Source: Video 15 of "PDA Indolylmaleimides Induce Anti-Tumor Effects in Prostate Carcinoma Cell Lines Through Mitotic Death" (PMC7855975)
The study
The authors compare two synthetic indolylmaleimide compounds, PDA-66 and PDA-377, on two human prostate carcinoma cell lines (PC-3, LNCaP) and one canine line (CT1258) in culture.

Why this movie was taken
It is one of a set of live cell movies of the three lines with solvent (DMSO) or compound. It most likely shows canine CT1258 cells with 10 µM PDA-377, as the text describes 15 movies covering controls, 5 and 10 µM. This is not certain: a longer supplementary list gives number 15 as LNCaP cells with 7.5 µM PDA-66. Cells were seeded in 96-well plates a day before the compound was added and kept at 37°C with 5% CO2. Single panel, greyscale transmitted light, no fluorescent marker. One image every 15 min for 72 h (289 frames); the printed clock (days:hours:minutes:seconds) runs from 0 to 3 days. Scale bar 250 µm.

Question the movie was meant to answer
How, if at all, do the number, shape, arrangement and division of the cells change over 72 h with the compound?

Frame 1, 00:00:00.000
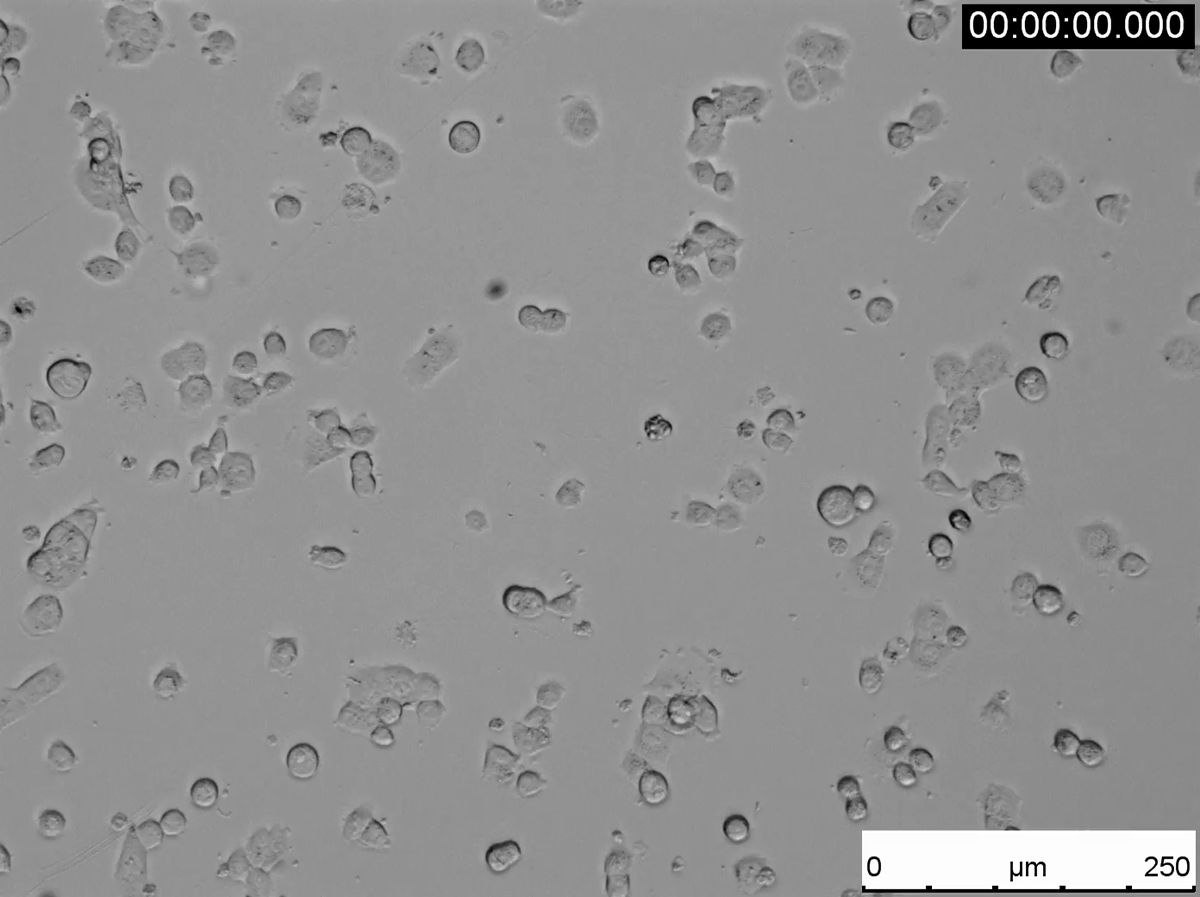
These are prostate carcinoma cells growing on plastic, probably the canine line CT1258, though the record leaves open human LNCaP. Such cells normally attach through integrin adhesions, spread on an actin and microtubule skeleton, and join neighbours into islands. To divide, a cell loosens its adhesions, rounds up, builds a microtubule spindle, pinches in two and flattens again. PDA-66 and PDA-377 are analogues of a GSK-3 inhibitor, but PDA-66 did not clearly inhibit GSK-3 protein in leukaemia cells, and it is reported to depolymerise microtubules in other cells (PMC5085236). The experiment therefore asks whether the compound stops division, kills cells or changes how they spread and cluster.

At time zero the population is sparse and mixed, a day after seeding. Some cells lie flat and faint, singly or in small islands, so they have attached. Many others are compact and refract strongly at their edges; they may be in mitosis, poorly attached or dying, and one frame cannot separate these. One cell on the left is constricted into a dumbbell, as in cytokinesis. Other touching round pairs could be recent daughters or simply neighbours. A few cells are several times larger than the rest, suggesting polyploidy or fusion, and some seem to overlap or enclose others. Shrunken, granular bodies indicate some death already. This mixture is the baseline, since the compound has presumably had little time to act.

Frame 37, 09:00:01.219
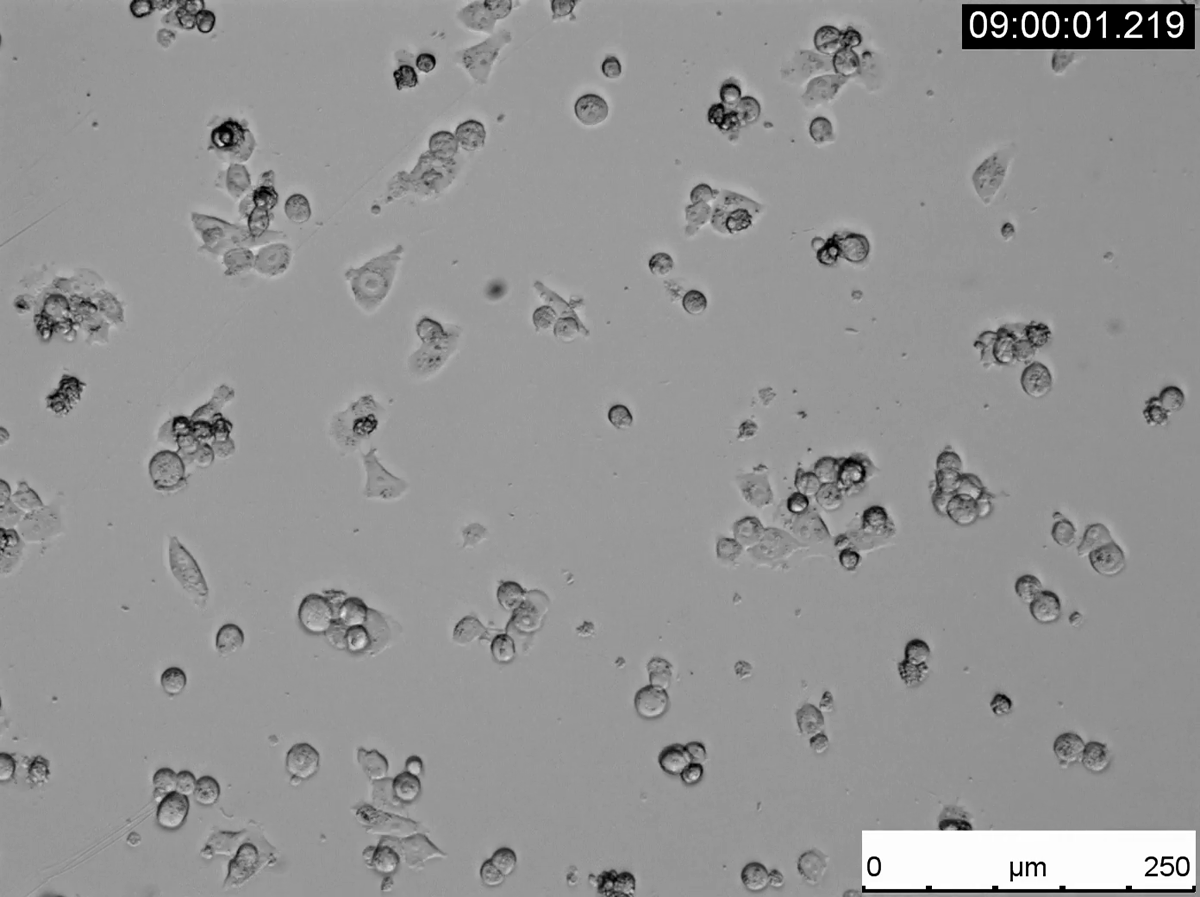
The cells are still dividing when the movie opens, but rounding, clumping and death soon take over. One dumbbell-shaped cell finishes cytokinesis: its two halves flatten into adjoining daughters by 45 to 60 min. A tight round pair farther right flattens together at about the same time, as new sisters would. I see no clear division after that.

Many cells spread into thin, polygonal islands over the first 1.5 to 3 h, so adhesion and actin-driven protrusion work. Others do the reverse. Between about 0:30 and 2:30 several flat cells round up within one or two frames, and at least two of them stay round and undivided to 9 h, far longer than a usual mitosis. They could be arrested in division, perhaps by microtubule disturbance, or simply detached. From about 2 to 3 h islands also begin to pull in and heap into clusters, as if contraction and cell-cell adhesion outweighed their grip on the plastic.

Death starts early too. In one upper island a cell blebs into dark beads within the first hour, and from about 5 h more cells in clusters turn shrunken, dark and knobbly. This looks like apoptotic blebbing, in which cleaved ROCK1 drives forceful contraction (PMC8087448), although necrosis is not excluded without a death marker. Other cells remain spread, so the response is uneven. Without the DMSO control, the compound is only a probable cause.

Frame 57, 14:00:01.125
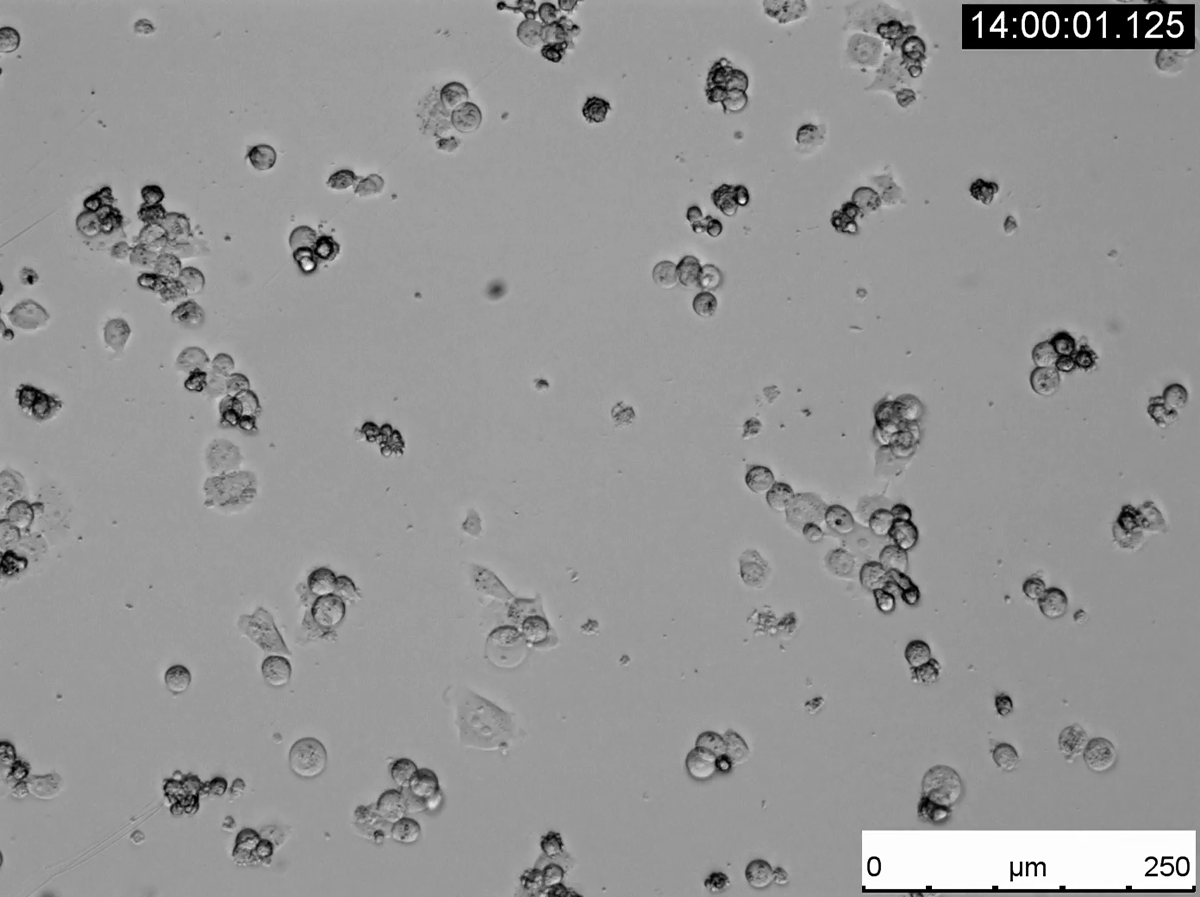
The population keeps losing cells to death, but the survivors remain active. Two patterns of death now stand out. A spread cell carrying a dark body collapses at about 11:00 to 11:30 into a string of beaded fragments, and a lone round cell that had held its shape breaks up between 11:45 and 12:00. Such rapid fragmentation fits apoptosis, and the second case shows that rounding can lead to death.

Rounding is not always terminal. A large round cell beside one cluster appears to flatten after about 12:15 into a coarse, granular form. It could have slipped out of mitosis undivided, as cells treated with microtubule poisons are known to do, or simply reattached; its neighbour obscures any division. A cell that had been round since about 2 h becomes oval, then bean-shaped, between 10:30 and 12:00 and moves off, without visibly pinching in two. Other singles and pairs stay round, and I see no clear division.

Meanwhile clusters shift, stretch and meet, and one polygonal cell crawls and stays spread. Two smooth round bodies inside it could be two small nuclei or two large nucleoli. Adhesion and motility therefore persist in part of the population.

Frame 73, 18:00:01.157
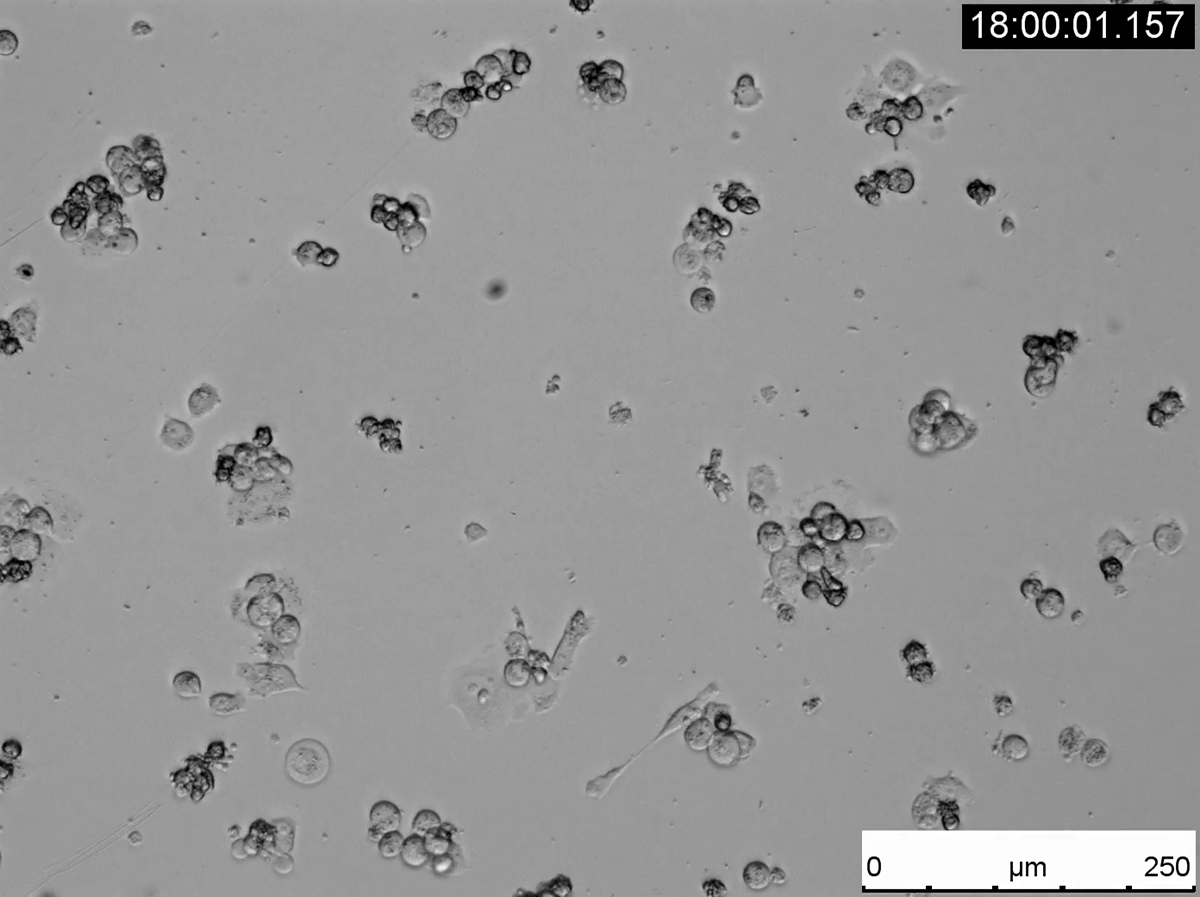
The surviving cells keep crawling and adhering, and this motility gathers scattered cells into fewer, tighter clumps. The polygonal cell noted earlier moves into a nearby cluster by about 17:15 and spreads broadly beneath its edge. An elongated cell crawls up to another cluster by 18:00, still trailing a long tail. Adhesion, protrusion and contraction therefore still work. On the left, a chain of round cells shortens into a heap on a flat, granular cell, as if contractile neighbours were pulling together over an anchored base.

Death continues among rounded cells: in one separate pair the smooth partner becomes dark and knobbly, and in another it shrinks and turns granular. The large solitary cell remains circular but looks broader and paler, through either partial flattening or swelling. A round cell joined by a thin thread to a spread cell near the right edge could be a late division or merely a tethered neighbour; I see no clear division elsewhere. Clumping alone thus says little about proliferation.

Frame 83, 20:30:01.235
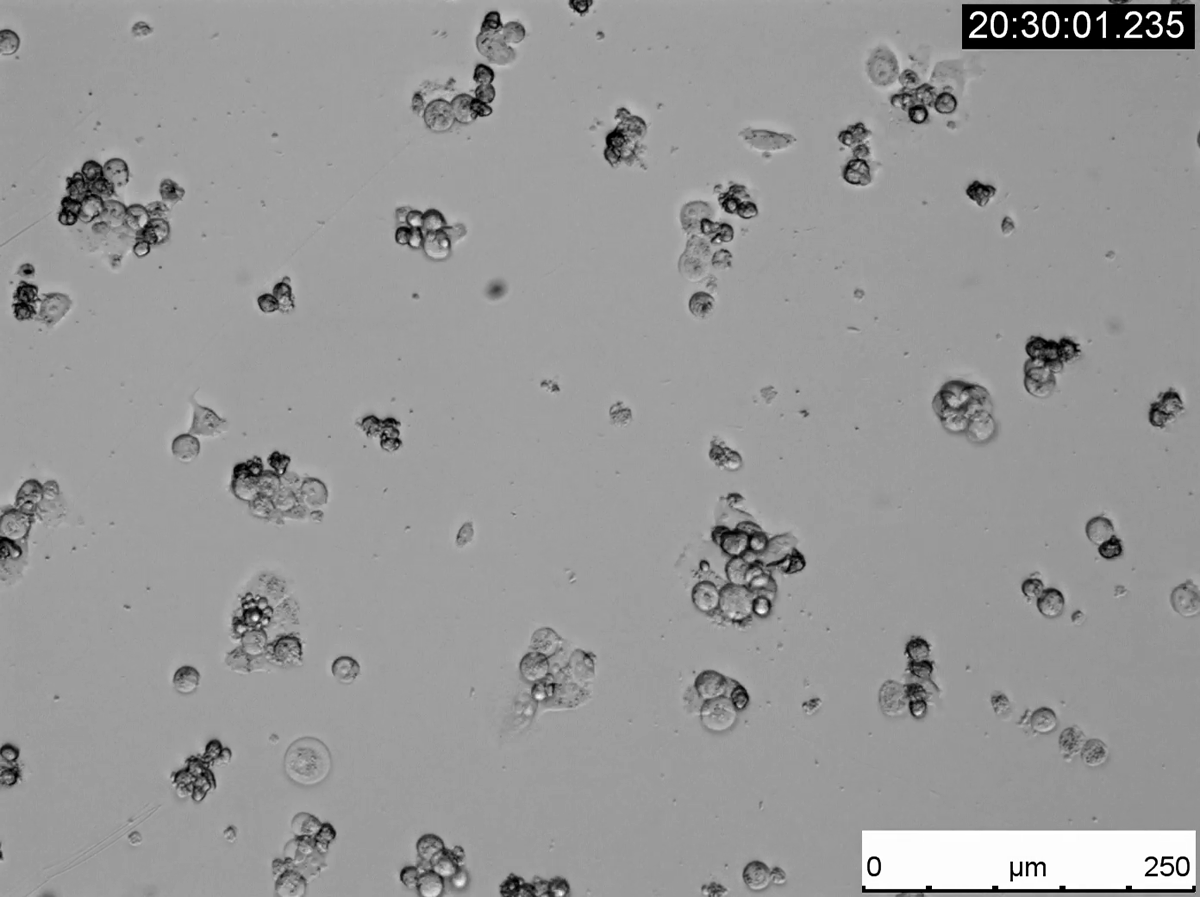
The surviving cells exchange partners rather than simply gather, so their contacts with each other and with the plastic are still being made and broken. The elongated cell does not stay with its clump. It leaves by 18:30 for the flat cells nearby, and a similar long cell stretches out of that group at 19:45 and crawls free by 20:00. Elsewhere a chain of clumped cells snaps in two. My description of motility as one-way gathering was therefore too simple.

A spread, granular cell carries dark remains up to a separate dark pair, so some dead material is apparently moved passively by living cells.

Cells change adhesion both ways: one flattens into a spindle, while a flat cell in the lower left is replaced by a nearby round one after 20:00, probably by entering mitosis or detaching. In the clump above, a cell seems to break into refractile beads, consistent with apoptosis. The threaded pair separates, which could be late abscission or just a broken tether; I see no clear division.

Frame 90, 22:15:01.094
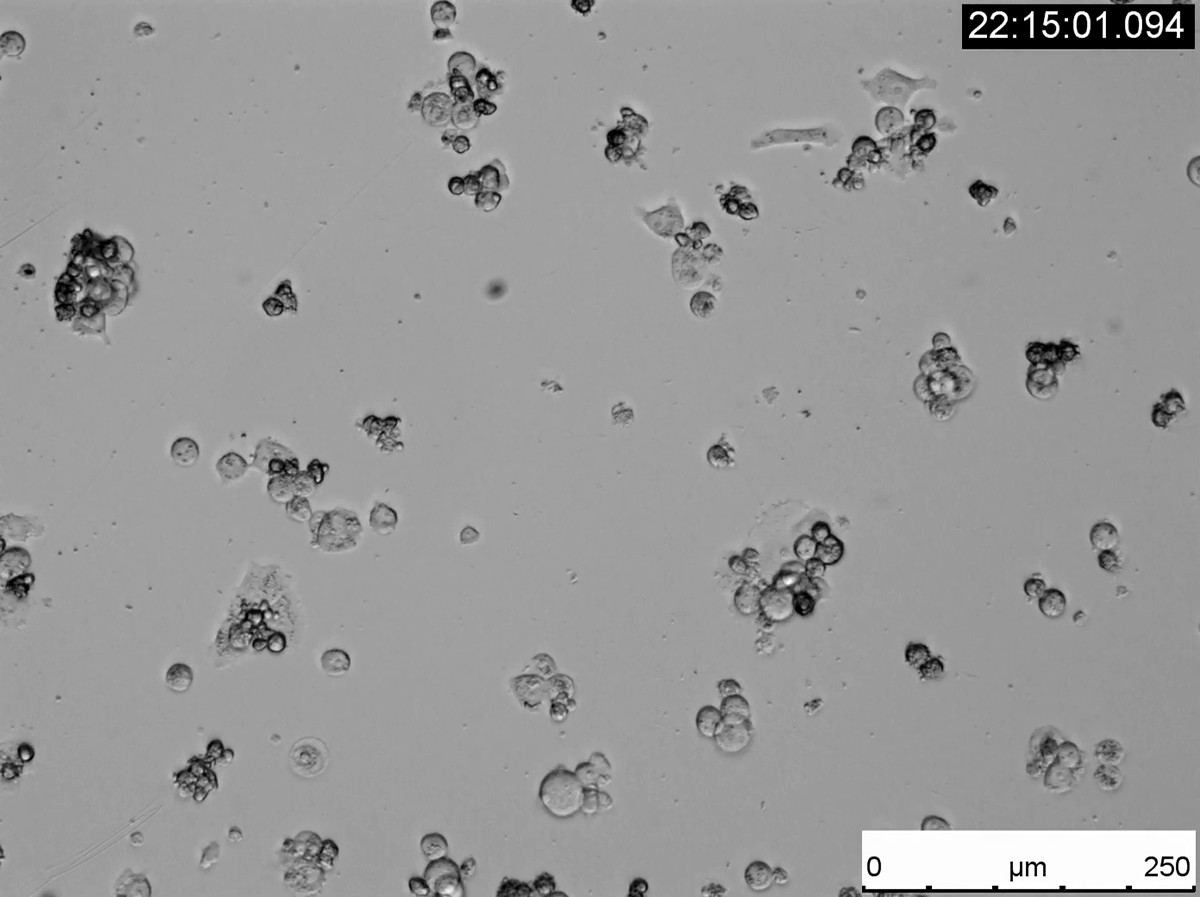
Spread, motile cells act as the engines that rearrange the population, hauling both living and dead partners. The granular cell carrying the dark pair disappears from its place between 22:00 and 22:15 as the neighbouring upper-left cluster tightens into a compact heap, so it probably merged there with its cargo. Toward the lower right, a large cell leaves a column of dark cells after 20:45, takes a dark body with it and joins a chain of granular cells, leaving a dark pair behind.

Other cells lose their spread shape: the tailed cell leaves its round partner, crawls to a cluster, then rounds up by 22:15. In a group pulling apart lower down, a very large, smooth round cell is evident by 21:30. It could be a polyploid cell entering mitosis, a fusion product or a detached giant.

The solitary large cell shrinks abruptly between 21:00 and 21:30 around a granular core. This favours earlier swelling followed by rupture, though contraction is possible. I see no clear division.

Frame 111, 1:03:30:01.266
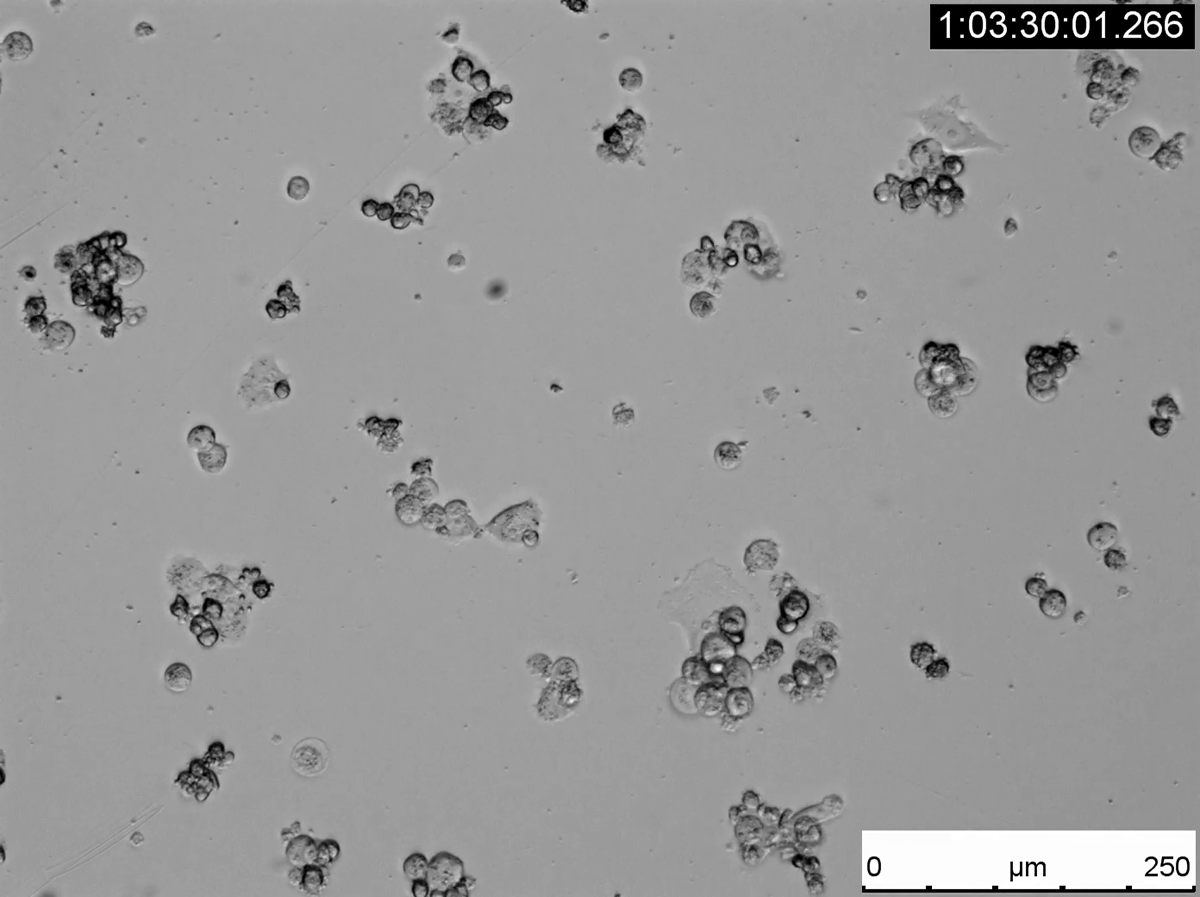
The surviving cells still crawl and pull strongly, but I see no clear division. The spotted round cell on the left gains a partner because a neighbour reaches it between 24:00 and 25:00. They then stay paired, so contact, not cytokinesis, can produce touching round pairs here.

The giant round cell stays spherical while flat cells attached to it appear to haul it to the lower edge by 25:00, so whatever keeps it rounded does not stop it being moved. A spread cell leaves the left-hand chain by 25:00 with a small dark body in tow. A lower-right group crawls nearly 200 µm to the large central clump, where a flat cell extends a broad sheet.

The upper-left heap loosens by 24:00 and releases a dark pair beside a pale round cell, perhaps the earlier cargo and carrier, so its tightening was reversible. At the upper right, a spread cell rounds up within 15 min against its round neighbour at 24:45, then turns ragged and granular between 27:15 and 27:30, probably through apoptosis. Rounding thus precedes death by less than 3 h here, while its partner stays smooth and undivided. The solitary ruptured-looking cell remains inert, consistent with death.

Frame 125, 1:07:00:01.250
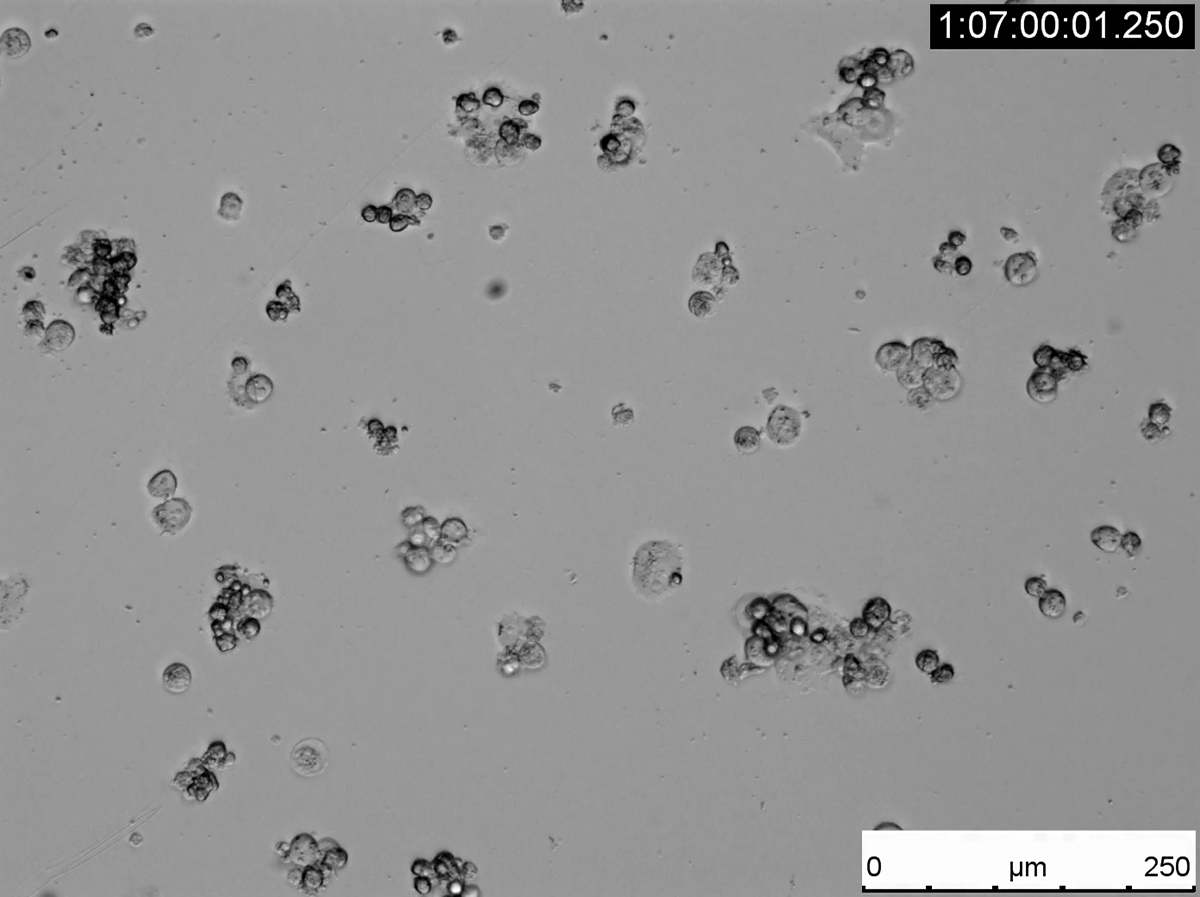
The surviving cells keep changing partners by crawling, and several compact, round-looking cells prove to be motile rather than fixed in mitosis or dead. On the left, the members of the round pair part by about 29:15 while a thin thread still joins them. One settles on the nearby granular cell, and the other pairs with a cell that has left the cluster below. A granular cell likewise leaves the large central clump, reaches a solitary round cell by 30:30 and appears to pull it closer through a short tether. Mitotic arrest is thus less likely for these movers, though not for stationary round cells.

Adhesion and cytoskeletal remodelling still work. The broad sheet retracts by 28:00, and the clump later fuses with its neighbour across a thin cell. Part of an upper-central cluster breaks away, crawls rightward, then separates into a large round cell and small dark companions.

The lower-right group leaves view, so its loss is not death. I see no clear division.

